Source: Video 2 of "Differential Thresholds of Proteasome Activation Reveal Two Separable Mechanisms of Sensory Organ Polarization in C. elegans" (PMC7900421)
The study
The authors film living C. elegans embryos by spinning disk confocal microscopy and ask how the sensory organs of the head, including the paired amphids, take shape and reach their places.

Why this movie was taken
To follow individual cells of the left amphid and neighbouring epidermal cells by hand from the 4-cell stage to the twofold stage. The embryo is wild type (label N2), seen from its left side. The grey signal is the GFP-tagged histone HIS-72, which marks nuclei; it comes on from the embryo's own genome, so brightness was adjusted over time. Coloured marks are drawn tracks: green AMsoL (amphid socket glia), yellow AMshL (amphid sheath glia), cyan ASEL (an amphid neuron), red XXXL and hyp5 (anterior-most epidermal cells). Early marks follow the precursors of these cells. Single panel; projection of a stack with 1 µm steps over 30 µm, every 3 min; clock in h:min, 00:00 to 09:57. Scale bar 5 µm.

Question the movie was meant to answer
What paths do the tracked socket, sheath, neuron and epidermal cells take, and how do their positions relative to one another change over time?

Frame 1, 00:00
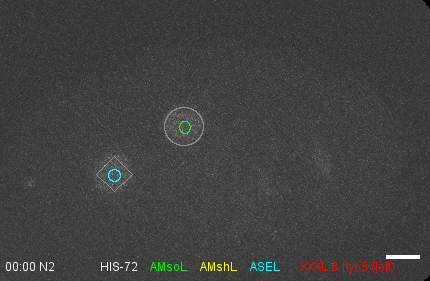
The left amphid is a sensory organ that will be built from cells of separate ancestry. Each mature amphid has twelve sensory neurons, including ASE, plus a sheath glial cell and a socket glial cell; the glia form a channel around the dendrite endings, and the socket joins that channel to the skin. From known C. elegans lineage, which is nearly invariant, ASEL descends from ABa, whereas AMsoL, AMshL, XXXL and left hyp5 come from ABp. Cells from two branches must therefore meet and then reach the nose together. In other work, amphid neurons and glia first form a rosette attached to the leading edge of hyp5, which carries the dendrite tips forward while the neuron cell bodies stay nearly still; the cell bodies move back only later, as the embryo elongates (PMC6400498). The tracks ask how glia, neuron and skin precursors move relative to one another.

Now the embryo is at the four-cell stage, with none of these fates yet formed. The ASEL mark sits in the anterior cell, ABa, and the socket mark in the more dorsal cell, ABp, probably standing for the other ABp-derived cells too, since no sheath or epidermal mark is separate yet. HIS-72 is barely above background, with only a faint haze at the marked nuclei. In other work tagged HIS-72 is loaded into the oocyte, and expression from the embryo's own copy is first seen near the 26-cell stage (PMC1484599), so this haze is probably maternal protein if the mother carried the reporter. The ventral and posterior sisters, EMS and P2, cannot be identified clearly.

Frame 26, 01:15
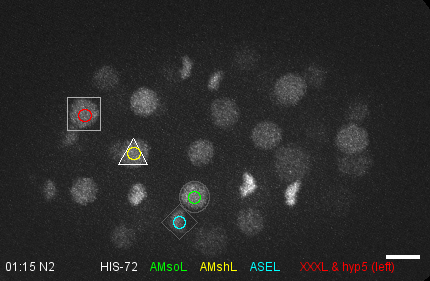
The embryo is in rapid cleavage, splitting its cytoplasm into ever smaller cells while the amphid lineages branch apart. Dozens of nuclei now replace the first few, each smaller than the early ones. Compact, bright HIS-72 bars are condensed mitotic chromosomes, several at once among interphase nuclei, as expected when related cells divide nearly in step.

The branching supports reading the first socket mark as the shared ABp ancestor. An epidermal mark appears separately at 00:27, just after the socket ancestor condenses its chromatin, probably ABpla parting from the socket's ABplp. The sheath mark appears at 01:12, one frame after a metaphase plate at the epidermal mark, probably as ABplaa divides. Sheath is thus closer kin to epidermis than to socket.

Between 00:12 and 00:24 the socket ancestor shifts about 11 µm ventrally and 4–5 µm anteriorly, consistent with the known ABpl movement, though embryo rotation could contribute. The ASEL precursor starts anteriorly but ends ventral to the socket precursor, probably because its line follows posterior daughters. The two lie about 4 µm apart in projection, which does not prove contact; sheath and epidermal precursors remain more anterior and dorsal.

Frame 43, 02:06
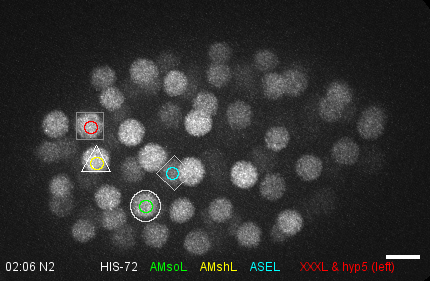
All four tracked lineages pass through another round of division, and the ASEL precursor then separates from the socket precursor. Epidermal, sheath and socket precursors carry condensed HIS-72 chromatin at 01:42, while many ventral neighbours reach this stage nearer 01:48, so related cells share timing but the embryo is not synchronous. By 02:06 smaller, round interphase nuclei crowd the embryo.

Division itself moves the tracks. Between 01:42 and 01:48 the sheath mark steps anteriorly, whereas socket and ASEL marks step posteriorly, matching known lineage if they follow the anterior daughter ABplaapa and the posterior daughters ABplpaap and ABalpppp. Slower movement follows: the socket precursor shifts anteriorly and the ASEL precursor dorsally, reversing their earlier dorsal–ventral order. Local cell rearrangement probably contributes, as may embryo rotation. ASEL's faint nucleus may lie deeper, so its earlier overlap with socket need not have meant contact. Sheath now lies just ventral to epidermis, its closer kin.

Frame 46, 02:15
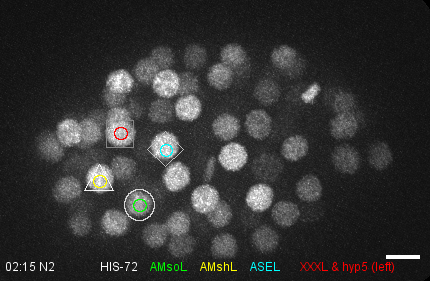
The embryo is between division rounds for the tracked lineages, whose marks now shift without any visible split. Much of this is probably the whole embryo rolling about its long axis: bright, superficial nuclei drift ventrally along most of its length while the ASEL precursor moves dorsally, as a deeper cell would in such a roll. This makes rotation likelier than local rearrangement for its earlier dorsal shift too.

The bright nucleus now at the ASEL mark is a neighbour that has moved across it in projection, so the ASEL precursor has not suddenly raised HIS-72.

The epidermal precursor moves about 4 µm posteriorly, but its anterior and dorsal neighbours also move about 2–5 µm that way. Most of its shift is therefore a movement shared by the surface there, or a tilt of the embryo, rather than migration of its own. The sheath precursor moves mainly ventrally and the socket precursor barely moves, so some differential movement within the anterior remains likely. In projection, sheath parts from epidermis and nears socket, but contact cannot be judged.

Two metaphase plates, one dorsal-posterior and one fainter and probably deep, show that other cells keep a different division schedule, perhaps in non-AB lineages.

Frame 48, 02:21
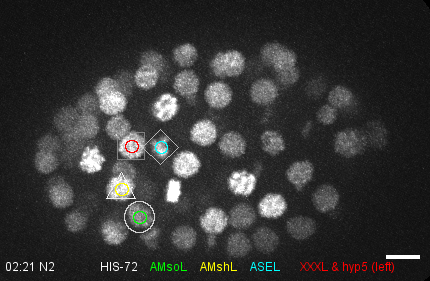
Some cells around the tracked lineages now enter the next mitotic round, and the ASEL precursor is probably among them, while the marked epidermal, sheath and socket precursors remain in interphase or early prophase. HIS-72 chromatin clumps in several lateral neighbours, and the cell ventral to the ASEL precursor goes from clumped chromatin at 02:18 to a metaphase plate by 02:21. These neighbours are probably AB64-stage cells leading a loosely synchronous round.

The embryo probably keeps rolling: bright superficial nuclei drift further ventrally while some faint posterior ones move dorsally. The bright neighbour slides posteriorly and ventrally off the ASEL mark, which supports the earlier reading of overlap. It exposes a nucleus much smaller and more compact than its interphase neighbours, which probably means condensed chromatin. ASEL itself rises, then drops back slightly, so rolling alone does not explain its path.

The marked precursors also draw together. The sheath precursor moves about 3 µm posteriorly, mostly after 02:18, coming within about 5 µm of socket in projection; the epidermal precursor similarly approaches ASEL. Unequal shifts among anterior neighbours favour some local rearrangement, but depth differences could contribute and contact remains unproven.

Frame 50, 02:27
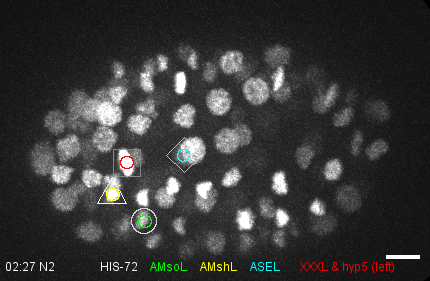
The marked precursors now enter and complete the next cleavage round at staggered times, and division again sets their positions. ASEL's precursor probably divides first: by 02:24 two small, dim nuclei flank its former position about 6 µm apart, one beside the epidermal precursor and the other carrying the mark posteriorly, matching known lineage if it follows ABalppppp.

Sheath and socket precursors carry compact mitotic chromatin at 02:24. By 02:27 sheath has two bright chromatin masses roughly 4.5 µm apart, and its mark takes the anterior one, consistent with ABplaapaa. Socket's smaller, dimmer nucleus suggests a daughter decondensing, but its sister is unclear. The epidermal precursor lags, reaching a metaphase plate only at 02:27.

The earlier approach of epidermis and ASEL is thus undone mainly by division. A bright interphase neighbour now overlaps ASEL, which need not mean contact.

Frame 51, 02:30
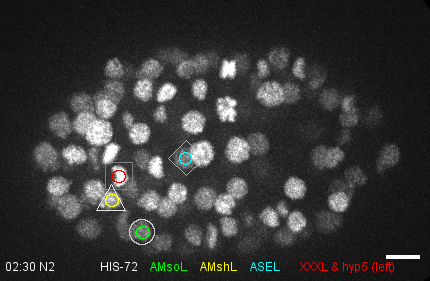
The epidermal precursor now follows sheath and socket through the round: its metaphase plate splits and the sister chromosome sets move apart, anterior and posterior. Two bright masses about 5.5 µm apart, set across the former plate, are probably the sisters. The mark takes the anterior one, which fits ABplaaapa, the branch leading to XXXL and hyp5. A third bright, elongated body just dorsal to it is probably another cell's mitotic chromatin, so the pairing of sisters is not certain. Division and ventral drift bring epidermis to about 3.5 µm from sheath in projection.

Sheath and its more posterior sister have meanwhile dimmed and spread, as chromatin does when nuclei re-form after mitosis. Many ventral neighbours have done the same, while more dorsal cells are only now dividing or condensing, so the round finishes earlier ventrally.

Most lateral nuclei drift ventrally and posteriorly by about 1–2 µm, probably continued rolling. Socket also moves ventrally and looks fainter, consistent with decondensing chromatin or greater depth. ASEL barely shifts as its bright neighbour slides posteriorly, exposing a dim nucleus.

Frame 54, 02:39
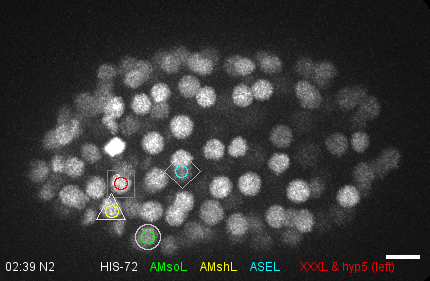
The cleavage round is finishing, and the four tracked precursors are back in interphase. The epidermal daughter and the nucleus posterior to it lose their bright chromatin and round up by 02:33, staying about 5 µm apart, which supports calling them sisters. The bright body dorsal to them also dims by 02:33, as expected at the end of mitosis.

Late dividers are mostly more dorsal and lateral. The neighbour posterior to ASEL forms a plate at 02:33 and splits by 02:36; its anterior daughter re-forms a nucleus overlapping ASEL in projection. The next cell posterior divides almost alongside it. One bright mitotic straggler remains dorsal to epidermis.

ASEL moves about 2 µm ventrally, mostly by 02:33, and ends nearer socket. Anterior nuclei drift ventrally about 1–1.5 µm while several posterior ones barely shift, so uniform rolling is insufficient; local crowding as the neighbour divides may contribute. Sheath and socket keep their spacing.

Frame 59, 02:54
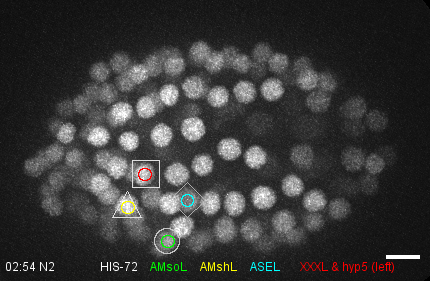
The ASEL precursor keeps moving through its neighbourhood while all four tracked precursors stay in interphase, so this displacement, unlike earlier jumps, cannot come from their own divisions. ASEL travels about 4 µm ventrally, quickly until 02:45 and then more slowly. The bright neighbour that overlapped it moves mainly posteriorly and is left dorsal, confirming that overlap as temporary. ASEL now lies between two brighter nuclei; its dimness suggests a deeper position, so it may be passing beneath them.

ASEL closes on socket from about 11 to 6.5 µm in projection. Socket, sheath and epidermis move about 2–3.5 µm posteriorly, partly with a drift shared by many lateral nuclei. Epidermis first dips ventrally, then reverses dorsally after 02:45, parting slightly from sheath. These opposing paths favour local rearrangement added to rolling or surface flow.

The late divider dorsal to epidermis splits by 02:42 and its daughters decondense; more anterior, dorsal stragglers follow at 02:45, ending the visible round.

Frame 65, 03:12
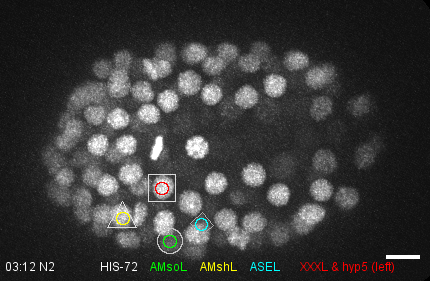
The ASEL precursor probably starts the next cleavage ahead of the other three, after continuing ventrally among its neighbours. It slides about 2.5 µm ventrally by 03:06, coming within about 4 µm of socket in projection. A compact bright patch then appears at its mark, and by 03:09 the mark has jumped about 2 µm posteriorly onto a small dim nucleus. This fits metaphase and a switch to the posterior daughter, ABalpppppp, about 45 min after the previous division. Overlap with the bright anterior neighbour adds signal and probably hides the sister. Division thus undoes part of the approach to socket.

Epidermis moves about 3 µm posteriorly and ventrally with many lateral nuclei, while socket barely shifts and sheath moves mainly ventrally; epidermis and sheath part to about 7 µm. Posterior dorsal nuclei hardly move, so a gap widens behind this lateral group. That argues for surface cells flowing ventrally, perhaps as gastrulation proceeds, rather than rolling alone.

A cell dorsal to epidermis condenses its chromatin at 03:09 and forms a metaphase plate by 03:12, so other lineages are also entering the round.

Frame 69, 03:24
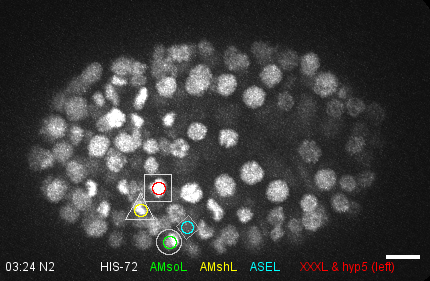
The sheath precursor now divides, and this time division draws its line toward the others. HIS-72 chromatin forms a compact plate at 03:21, then by 03:24 the mark has shifted about 2–3 µm posteriorly onto one bright mass. This fits the posterior daughter, ABplaapaap, with its probable sister about 6 µm anterior. Sheath thereby comes within about 4 µm of epidermis and nearer socket in projection.

Neighbouring lateral cells divide first, each passing from plate to split in about 3 min. The epidermal precursor again lags, with compact chromatin only at 03:24, while most dorsal-posterior nuclei remain in interphase.

ASEL moves about 2 µm anteriorly, mostly by 03:21, to about 3.5 µm from socket. A plate beside it then probably belongs to its clumping bright neighbour, whose division may displace ASEL. If it is ASEL's own, the division I placed at 03:09 was too early. Socket barely moves; the bright chromatin at its mark could be its own mitosis or that neighbour's anterior daughter.

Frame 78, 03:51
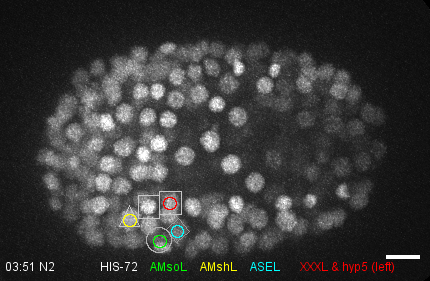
The epidermal precursor is the last of the tracked cells seen to finish the round, and this division probably separates the XXXL and hyp5 lines: by 03:30 two bright chromatin masses lie about 4 µm apart along the body axis, and both are now followed. From known lineage this fits XXXL, ABplaaapaa, in front and its sister ABplaaapap, probably hyp5, behind. Their chromatin decondenses by 03:36.

With divisions over, slower movement takes hold. The epidermal sisters drift ventrally about 2.5 µm, ending about 4 µm from ASEL and 6 µm from socket in projection. Large lateral nuclei drift ventrally by about 3 µm too, so this is a shared surface movement or rolling. Socket and ASEL lie near the ventral edge, where such motion turns into depth, so some of the approach may be apparent. Sheath, socket and ASEL also shift anteriorly about 1.5–2 µm, and socket and ASEL stay about 3 µm apart.

Dorsal and anterior plates at 03:30 have mostly resolved into smaller nuclei by 03:36, whereas two posterior cells form plates only at 03:48 and split by 03:51, probably in slower lineages. ASEL's division time remains unsettled.

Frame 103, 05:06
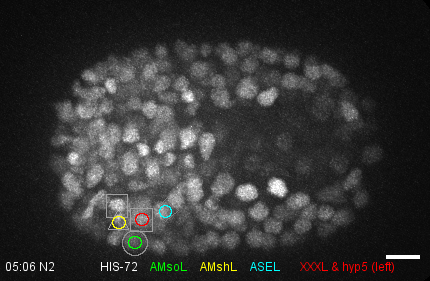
The epidermal line begins to overtake the amphid lines toward the nose, while ASEL's line falls behind. Both epidermal nuclei move about 4–4.5 µm anteriorly, mostly after 04:30. Socket drifts posteriorly, then moves anteriorly to a net 3.5 µm. Sheath advances until about 04:57, then steps back some 2.5 µm by 05:06, for a net 1.5 µm. Compact, bright HIS-72 chromatin overlaps its mark at 05:00–05:03, so this step is probably a division, with the mark following the posterior daughter, as known lineage expects for AMshL. The anterior epidermal nucleus thus goes from behind sheath to just dorsal of it.

ASEL moves about 3 µm dorsally, with a quick glide between 04:30 and 04:42, as the posterior epidermal nucleus shifts ventrally. Their projected overlap at 04:15–04:30 suggests different depths, with dim ASEL probably beneath the skin. ASEL ends behind epidermis, its separation from socket doubling to about 6.5 µm. Rolling could move surface and deep cells oppositely, and an unresolved ASEL division could contribute, but unequal anterior shifts favour local rearrangement.

A small, very compact HIS-72 body persists from about 04:09 to 04:36, too long for a metaphase, so it is probably a dying cell. No dendrites are labelled, so towing cannot be judged.

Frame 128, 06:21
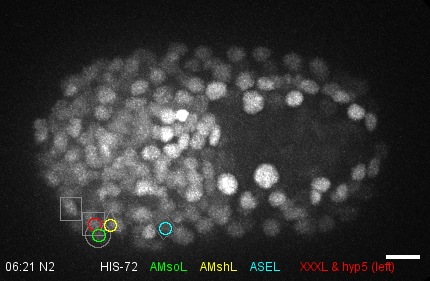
The amphid now stretches along the body axis: epidermis and socket lead toward the nose, while sheath lags and ASEL stays back. Both epidermal nuclei advance about 7 µm. Socket, after a brief posterior shift, follows by about 5.5 µm net and ends within 2 µm of the posterior one in projection. Sheath moves with them until about 06:00, then slips back to a net 1.3 µm, so epidermis and socket both pass it. The front edge of the head advances only about 2 µm, so rearrangement probably exceeds whole-embryo reshaping.

Two rows of bright, probably epidermal nuclei flank the presumed gut, so the embryo has probably rolled to a nearly dorsal view, and movement toward or away from the amphid's edge may be left–right rather than dorsal–ventral. ASEL drops about 2.5 µm toward that edge by 05:18, so its earlier shift away and doubled separation from socket were largely transient. Its lasting separation develops afterward, from about 4 to 10 µm. This fits a neuron soma staying behind while skin and socket carry tips forward, but no processes are labelled.

A compact, very bright HIS-72 body among the deep nuclei in front of the presumed gut persists from about 06:03 to 06:21, more consistent with a dying cell than a brief metaphase.

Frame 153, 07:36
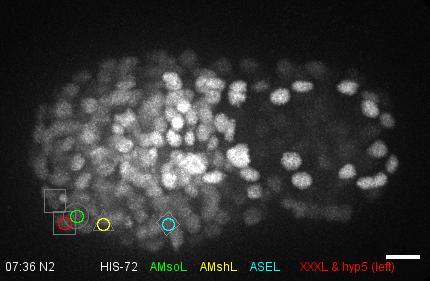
The amphid is now strung out in the order epidermis, socket, sheath, ASEL, because front cells keep advancing while the neuron stays put. The posterior epidermal nucleus moves about 4.5 µm anteriorly, mostly by 07:24. Socket goes with it until 07:00, then is overtaken and steps away from the embryo's edge. Sheath slips back until 06:45, then jumps forward about 2 µm by 07:00, for a net 1 µm. ASEL ends almost where it began, so its separation from socket grows from 10 to nearly 14 µm while the head edge hardly moves. Skin-led transport of anchored tips would fit, since amphid cell bodies also stay nearly still during that phase in other work (PMC6400498), but no processes are labelled.

The paired rows of nuclei still flank the presumed gut, so the view stays nearly dorsal. The large nuclei there drift forward as those rimming the tail move back, perhaps early reshaping.

A plate-like HIS-72 bar at 07:00, gone by 07:12, is probably a late division.

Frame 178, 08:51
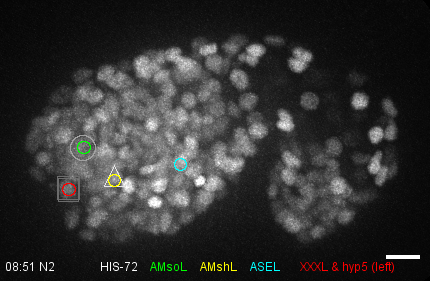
The embryo rolls from a nearly dorsal view into left profile as its body bends into a fold. Little shifts until 08:00. Then, mostly from 08:12 to 08:39, bright superficial nuclei move to the dorsal rim and the amphid comes off the edge onto the near face, which supports the dorsal-view reading. A ventral cleft now separates head from tail, and the tail creeps forward, as expected when epidermal contraction starts elongation.

All tracks swing dorsally about 5–10 µm, mainly from rolling. Socket's 2 µm spacing from epidermis, which I read as close, becomes about 6.6 µm, so depth probably hid part of it. Socket still climbs nearly 2 µm after 08:39 while epidermis and sheath barely move, which suggests real rearrangement. Socket and ASEL keep about 14 µm, so the amphid's stretch is largely held.

Two large bright nuclei at the front of the presumed gut divide in turn: one forms a plate at 07:45–07:48 and splits by 07:51, and the next forms a plate at 07:57–08:00 and splits by 08:06. Several very bright nuclei in the ventral head persist from about 08:30 and move with their neighbours, so they are not brief mitoses; strong labelling or a superficial position is as likely as cell death.

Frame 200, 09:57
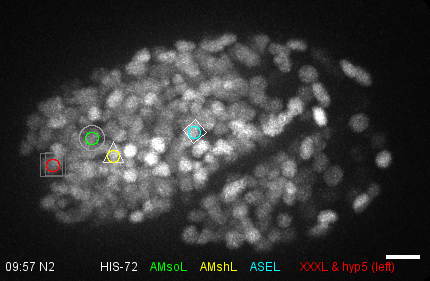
The embryo is elongating toward twofold while the epidermis completes its lead at the nose. The tail slides steadily beneath the head by about 13 µm, and many epidermal-looking nuclei around the fold lengthen along the body axis, as expected when contracting epidermis narrows and lengthens the body.

The epidermal pair moves first, about 2 µm dorsally by 09:12 while sheath barely shifts, and ends about 2.3 µm further anterior. Socket does not follow and slips about 1 µm posteriorly. Sheath and ASEL rise later, mostly after 09:24, probably largely with the rolling, bending head. Epidermis–ASEL separation grows from about 17 to 21 µm, but socket–ASEL only from 14 to 15 µm. Socket's cell body may now stay back like the neuron's while its process remains at the tip. In other work, amphid neuron cell bodies move posteriorly at this later stage, as the embryo elongates (PMC6400498), but no processes are labelled here.

A HIS-72 bar ventral to ASEL at 09:45, gone by 09:57, is probably a late division. A bright nucleus near ASEL, very compact at 08:51, has lost that form by 08:54, which fits mitosis better than a lasting corpse.

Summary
The left amphid is assembled from cells of separate ancestry. First, division and local rearrangement gather their precursors, then unequal forward movement strings them along the head. From 00:00 to about 03:30, HIS-72 chromatin shows repeated cleavage rounds, and each division can step a lineage forward or back. Between rounds, ASEL's precursor moves ventrally past brighter neighbours, closing on socket from about 11 µm at 02:39 to 6.7 µm at 02:54 and 3.7 µm at 03:06, though rolling contributes. From 03:51 to 05:06 the tracked cells lie within about 7 µm of one another in projection. Sheath probably divides once more near 05:03. Epidermis and socket then advance while sheath lags and ASEL's nucleus stays back, so socket–ASEL separation reaches nearly 14 µm by 07:36. The embryo rolls and folds from 08:12, and by 09:57 epidermis–ASEL separation is about 21 µm. This fits other work in which amphid dendrite tips ride the leading edge of hyp5 while cell bodies stay nearly still, then move back during elongation (PMC6400498), but this movie labels only nuclei, so anchoring and towing remain inferences.

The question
The movie answers this partly. Relative order is clear: the lines start apart, cluster in the anterior half by 03:51, and then sort along the body axis. Epidermis passes sheath between 05:06 and 06:21, and socket passes sheath in the same period. By 06:21 the order is epidermis, socket, sheath, ASEL; socket briefly draws level with epidermis near 07:00, and the order then holds to 09:57. The XXXL and hyp5 marks stay together, nearly overlapping at the end. True paths are less certain, because projection hides depth and the embryo rolls. Rolling adds apparent movement around 02:15 and 08:12–08:39, and the view is probably nearly dorsal from about 05:00 to 08:10, so shifts across the body then are partly left–right. Contact, dendrites and the cause of the movement cannot be judged, and ASEL's division near 03:09–03:21 is unsettled.

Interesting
The epidermal precursor is the last seen to divide in two successive rounds, splitting by 02:30 and by 03:30, although socket's division in the second is not visible. Lineage-specific cycle length could set when skin is free to rearrange. I am fairly sure of the lag behind sheath but not of its purpose; timing divisions in several embryos, then altering that cell's cycle, would test it.

Sheath does not advance steadily: it slips back between about 06:00 and 06:45, then jumps about 2 µm forward by 07:00. Unlike its step near 05:03, this shows no chromatin condensing at its mark. It might be squeezed by neighbours or pulled intermittently. Confidence is moderate because rolling and tracking error could contribute; 3D tracking relative to neighbours with membrane labels would help.

Socket moves with epidermis until 07:00 but slips back about 1 µm after 08:51 while epidermis advances, leaving them about 7 µm apart at 09:57. Its cell body may stop while its process stays attached at the nose. I am moderately sure of the separation and unsure of the mechanism; labelling socket membrane and junctions, then severing the process by laser, would test it.

